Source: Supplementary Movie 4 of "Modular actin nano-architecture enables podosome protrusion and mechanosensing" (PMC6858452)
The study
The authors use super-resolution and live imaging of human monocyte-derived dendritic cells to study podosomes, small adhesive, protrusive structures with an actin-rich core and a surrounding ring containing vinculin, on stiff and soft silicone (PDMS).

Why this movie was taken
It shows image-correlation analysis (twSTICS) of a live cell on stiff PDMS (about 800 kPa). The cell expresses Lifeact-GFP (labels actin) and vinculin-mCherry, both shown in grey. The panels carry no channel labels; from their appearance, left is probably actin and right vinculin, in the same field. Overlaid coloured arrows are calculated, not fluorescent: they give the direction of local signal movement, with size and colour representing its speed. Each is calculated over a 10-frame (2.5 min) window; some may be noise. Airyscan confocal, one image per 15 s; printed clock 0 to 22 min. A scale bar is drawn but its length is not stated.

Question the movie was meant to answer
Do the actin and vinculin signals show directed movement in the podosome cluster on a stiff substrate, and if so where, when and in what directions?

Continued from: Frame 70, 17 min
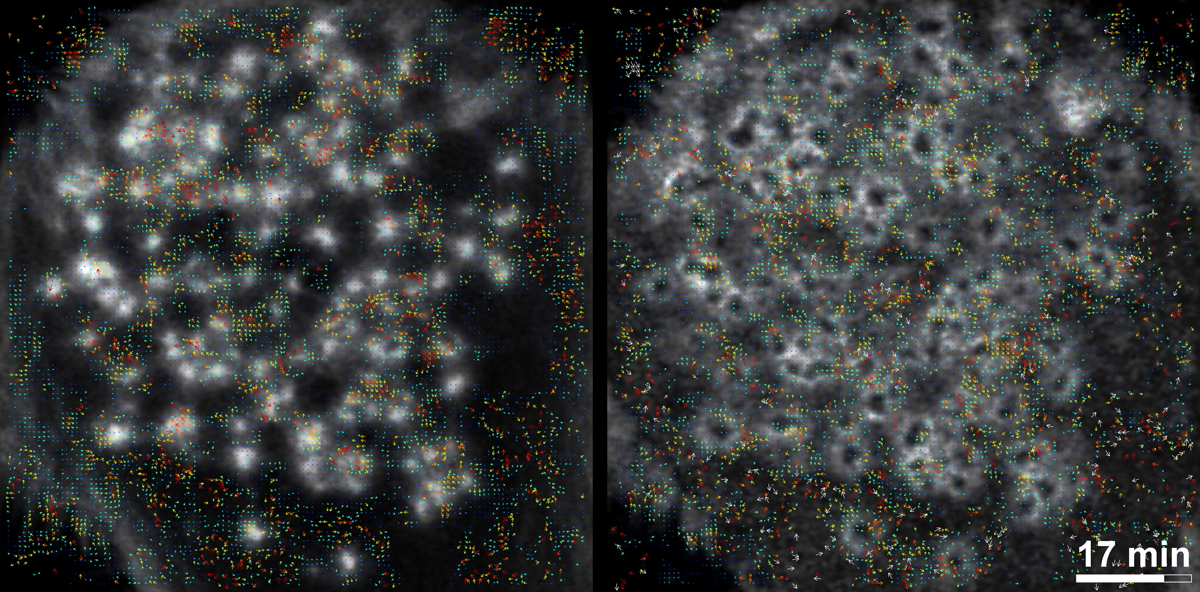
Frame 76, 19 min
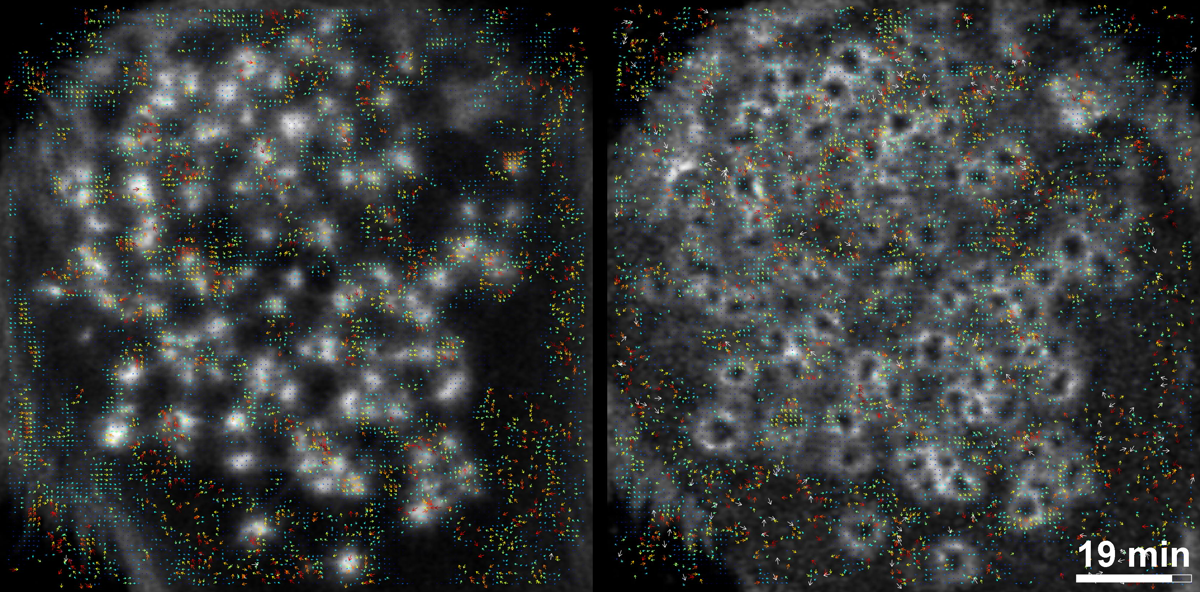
The cluster is again replacing podosomes in its upper-left interior while its lower half settles into better-defined units. The two large upper-left cores and the row along the gap's upper edge break up under fast actin vectors. Compact cores strengthen nearby, including one farther inside the upper interior and two stacked at the gap's left edge. The lower of that pair brightens within about a minute beneath a burst of fast vectors that then subsides, as expected for local assembly. Vinculin follows this rearrangement, losing the dense left-hand frame and outlining cores farther into the upper interior.

Lower right of the gap, crowded actin resolves into discrete cores, vinculin condenses into distinct rings and the fast actin patch largely fades, so stable core-ring units show little apparent motion. Lower-left and isolated lower podosomes also keep or sharpen their rings. At the left margin, vinculin condenses briefly, then disperses as its cores dim. At the right edge a ring becomes clear although its actin broadens and dims, so core strength and ring definition are not strictly coupled. Still no shared direction appears.

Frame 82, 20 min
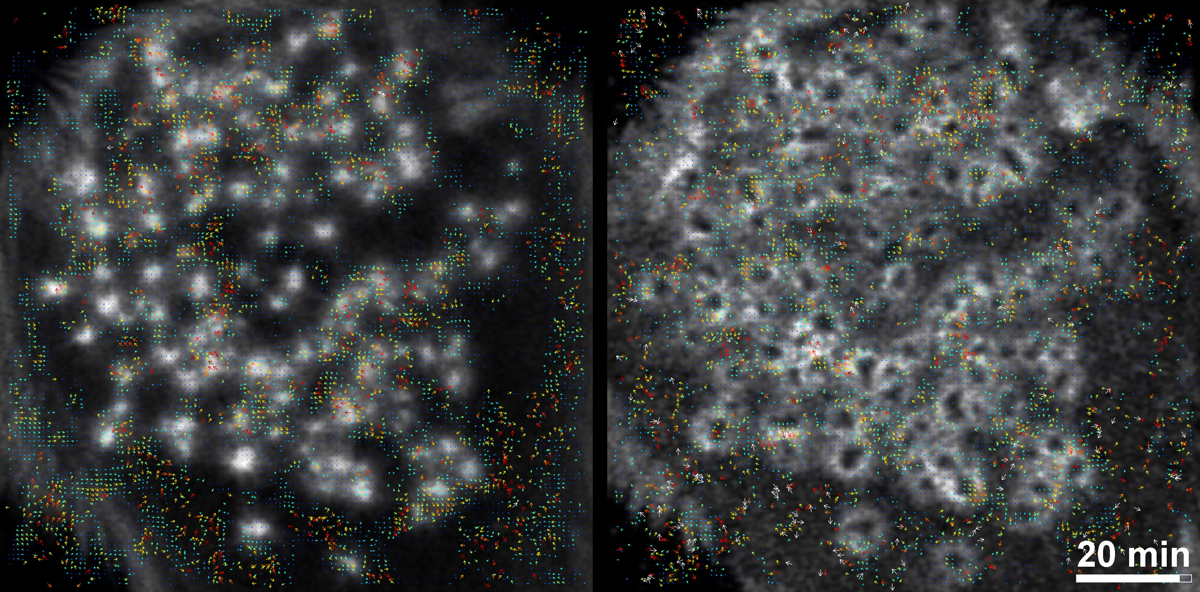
The cluster is dismantling several podosomes strengthened in the last interval and building others nearby. Of the two stacked cores left of the gap, the lower loses its original peak first, as actin gathers between it and the upper one; whether that is a displaced core or a new one cannot be told. The upper core shrinks only in about the last half minute. The large upper-interior core fades over a little more than a minute, with fast actin vectors strongest as it disappears, while cores to its lower left and along the right side of the upper interior strengthen.

Inside the gap, a core grows in place and its vinculin ring sharpens with it rather than after it, the same joint assembly seen when the first gap core formed. It and a compact neighbour, the long-lived gap core, carry mostly slow vectors, so established cores need not show fast motion.

Lower left of the gap, vinculin condenses around strengthening cores beneath a fast patch, and fast actin vectors overlap there: probably joint remodelling, or possibly coupled transport. The right-edge ring and lowest isolated podosome weaken, but its neighbour persists. Directions remain mixed, without a cluster-wide stream.

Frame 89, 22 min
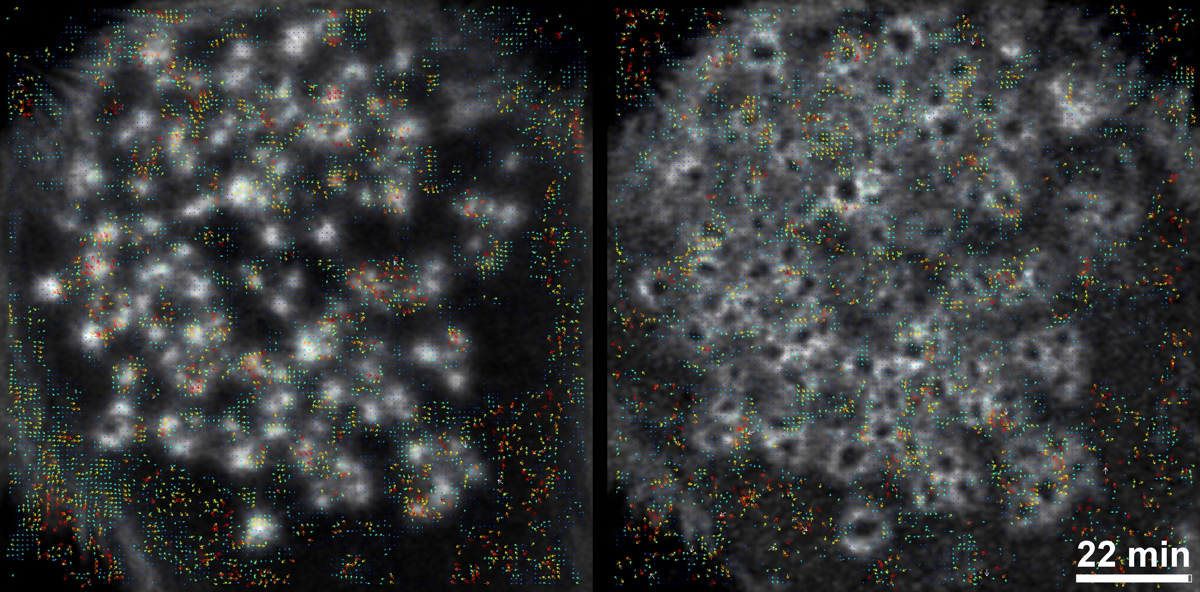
The cluster ends the movie still exchanging podosomes, with its clearest gain at the central gap's upper edge. An established core there strengthens in place within about a minute, drawn out on one side into an actin streak, perhaps a connecting filament bundle or an adjoining core. Vinculin condenses into a bright closed ring over the same frames, so protrusion and adhesive loading again rise together instead of one visibly leading. The core's centre carries mostly slow vectors.

Inside the gap, one core fades while its upper neighbour brightens, and another core swells on the lower border. The diagonal actin band to the right breaks into patches under fast vectors as its rings blur. The lowest isolated podosome disappears, yet its neighbour gains a sharper ring. Fast vectors also linger in a dark spot left of the gap, where actin was recently lost, probably because the 2.5-minute window retains that loss.

Overall, actin and vinculin show episodic, mixed-direction local motion, largely inseparable from turnover; no sustained cluster-wide flow is evident.

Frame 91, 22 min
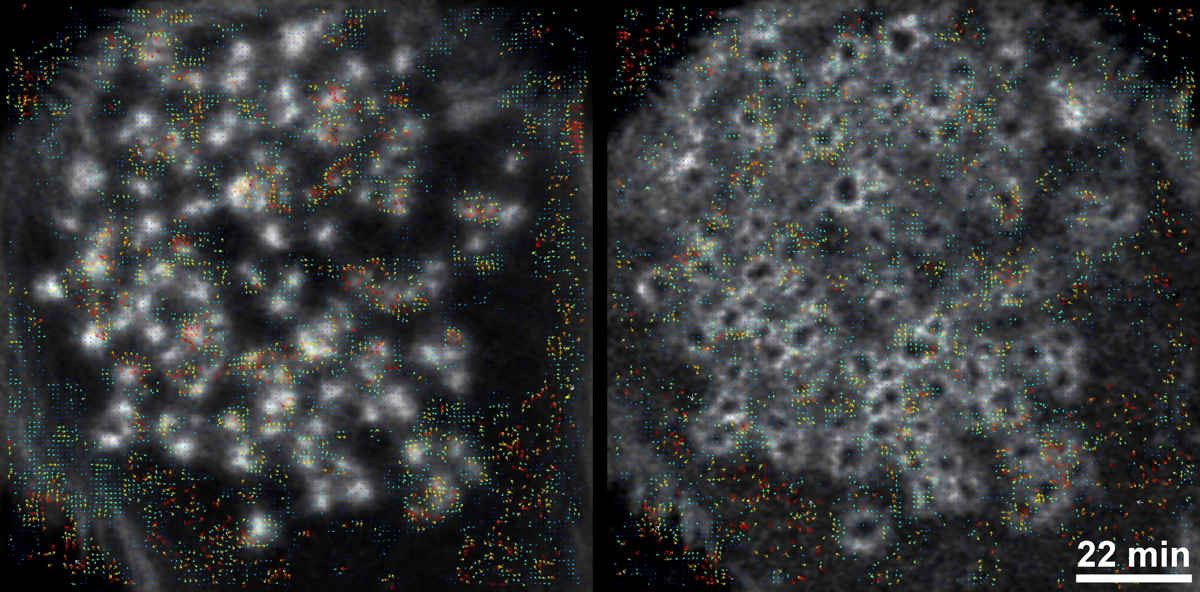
Within the last half minute, the cluster's brightest podosome, at the central gap's upper edge, stops strengthening and begins to remodel. Its core spreads and loses its compact peak as faster actin vectors reach it, while the vinculin ring stays closed but dims, so the slow motion seen at this site just before was temporary. On the gap's lower border, the dense vinculin beneath another core begins to thin over the same interval, probably as local tension on talin falls.

The isolated lower podosome also loses actin and its ring fades. In the detached lower-right group, cores and rings weaken as fast actin and vinculin vectors overlap, which could mean coupled movement but is better explained by joint disassembly. Two frame steps cannot separate a lasting decline from a brief fluctuation, and the vector windows reach about a minute beyond the last image, so the fast vectors may partly report changes not shown. The movie therefore ends with local, mixed-direction motion and no flow shared across the cluster.

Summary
Each podosome pairs an actin core, which in other work is Arp2/3-nucleated and pushes on the substrate, with a vinculin ring that probably engages as surrounding actomyosin filaments pull on talin. At 0 min this cell already has over a hundred cores in mostly diffuse vinculin. By 2–4 min many rings are distinct, and by 7 min cores are somewhat more numerous and the cluster much more restless. The cluster then persists while its units turn over, often within about a minute: two large left-interior cores break up near 7 min, and the centre thins near 9 min. A podosome assembles in place in that gap by 11 min, core and ring together; it dims at 14 min, recovers by 16 min and is still there at 22 min, so some units outlast many neighbours. Activity shifts to the lower left at 12 min, back to the upper interior at 14 min, and keeps alternating between neighbourhoods. More slowly, the right flank loses much of its actin between 11 and 16 min while the lower interior gains podosomes. Near 22 min a core at the gap's upper edge acquires a bright ring, then begins to spread as the ring dims. Rings rise and fall with their cores, usually within one 15-second frame.

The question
Partly. Actin and vinculin both show local, episodic apparent motion with mixed directions, and no sustained stream crosses the cluster: net direction is at chance level, directions agree only within about one core spacing, and a site keeps little of its direction beyond the 2.5-minute window. Fast actin vectors cover about 3% of the cluster at first, 15% by 7 min, and then stay high. They gather where cores grow, split or vanish (around the gap core at 11 min, over it as it dims at 14 min, over the upper-interior core lost at 20 min), mark places where actin fluctuates about 1.5 times more, and favour loss over gain. Fast vinculin patches often accompany ring changes (7, 12, 14 min). Actin and vinculin directions agree more often than chance, though weakly in the drawn vectors, so the two components do change together; joint assembly or loss could produce this as well as coupled transport. In similar clusters on glass, much stronger actin–vinculin agreement and correlation over several podosomes have been reported (PMC5062568). Fast vectors also fill dark regions outside the cluster, each map pools about a minute either side of its image, and small vectors are hard to read, so weak or brief directed flow cannot be excluded.

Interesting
First, core and ring intensities move together with no consistent lag (correlation about 0.7 across 165 sites, peaking at zero lag), as reported for dendritic-cell podosomes elsewhere (PMC10202956). One collapsing core at 12 min leaves a partial ring briefly behind. Synchrony within 15 seconds is well supported here; what sets it is not. Imaging every second or two, with and without Arp2/3 or myosin inhibition, would show whether protrusion or tension leads.

Second, some sites are kept or reused: the isolated lower podosome fades by 2 min and returns at nearly the same place, and the gap core dims and recovers, while neighbouring groups cycle out of step. The lowest isolated podosome, by contrast, is lost by 22 min. Residual adhesions might preserve sites, or neighbours might compete for actin; both are guesses. Comparing site reuse with randomised positions, then ablating one core and following its neighbours, would help.

Third, the fan at the upper-right marginal contact loses actin and vinculin together in the first 7 min. Its compact inner spot behaves differently: vinculin falls only about a tenth by 22 min while actin there nearly halves. Vinculin may be retained with little actin, unlike most podosome rings. The divergence is fairly clear, the cause uncertain. Vinculin FRAP, talin and paxillin labelling, and a tension sensor could test this.

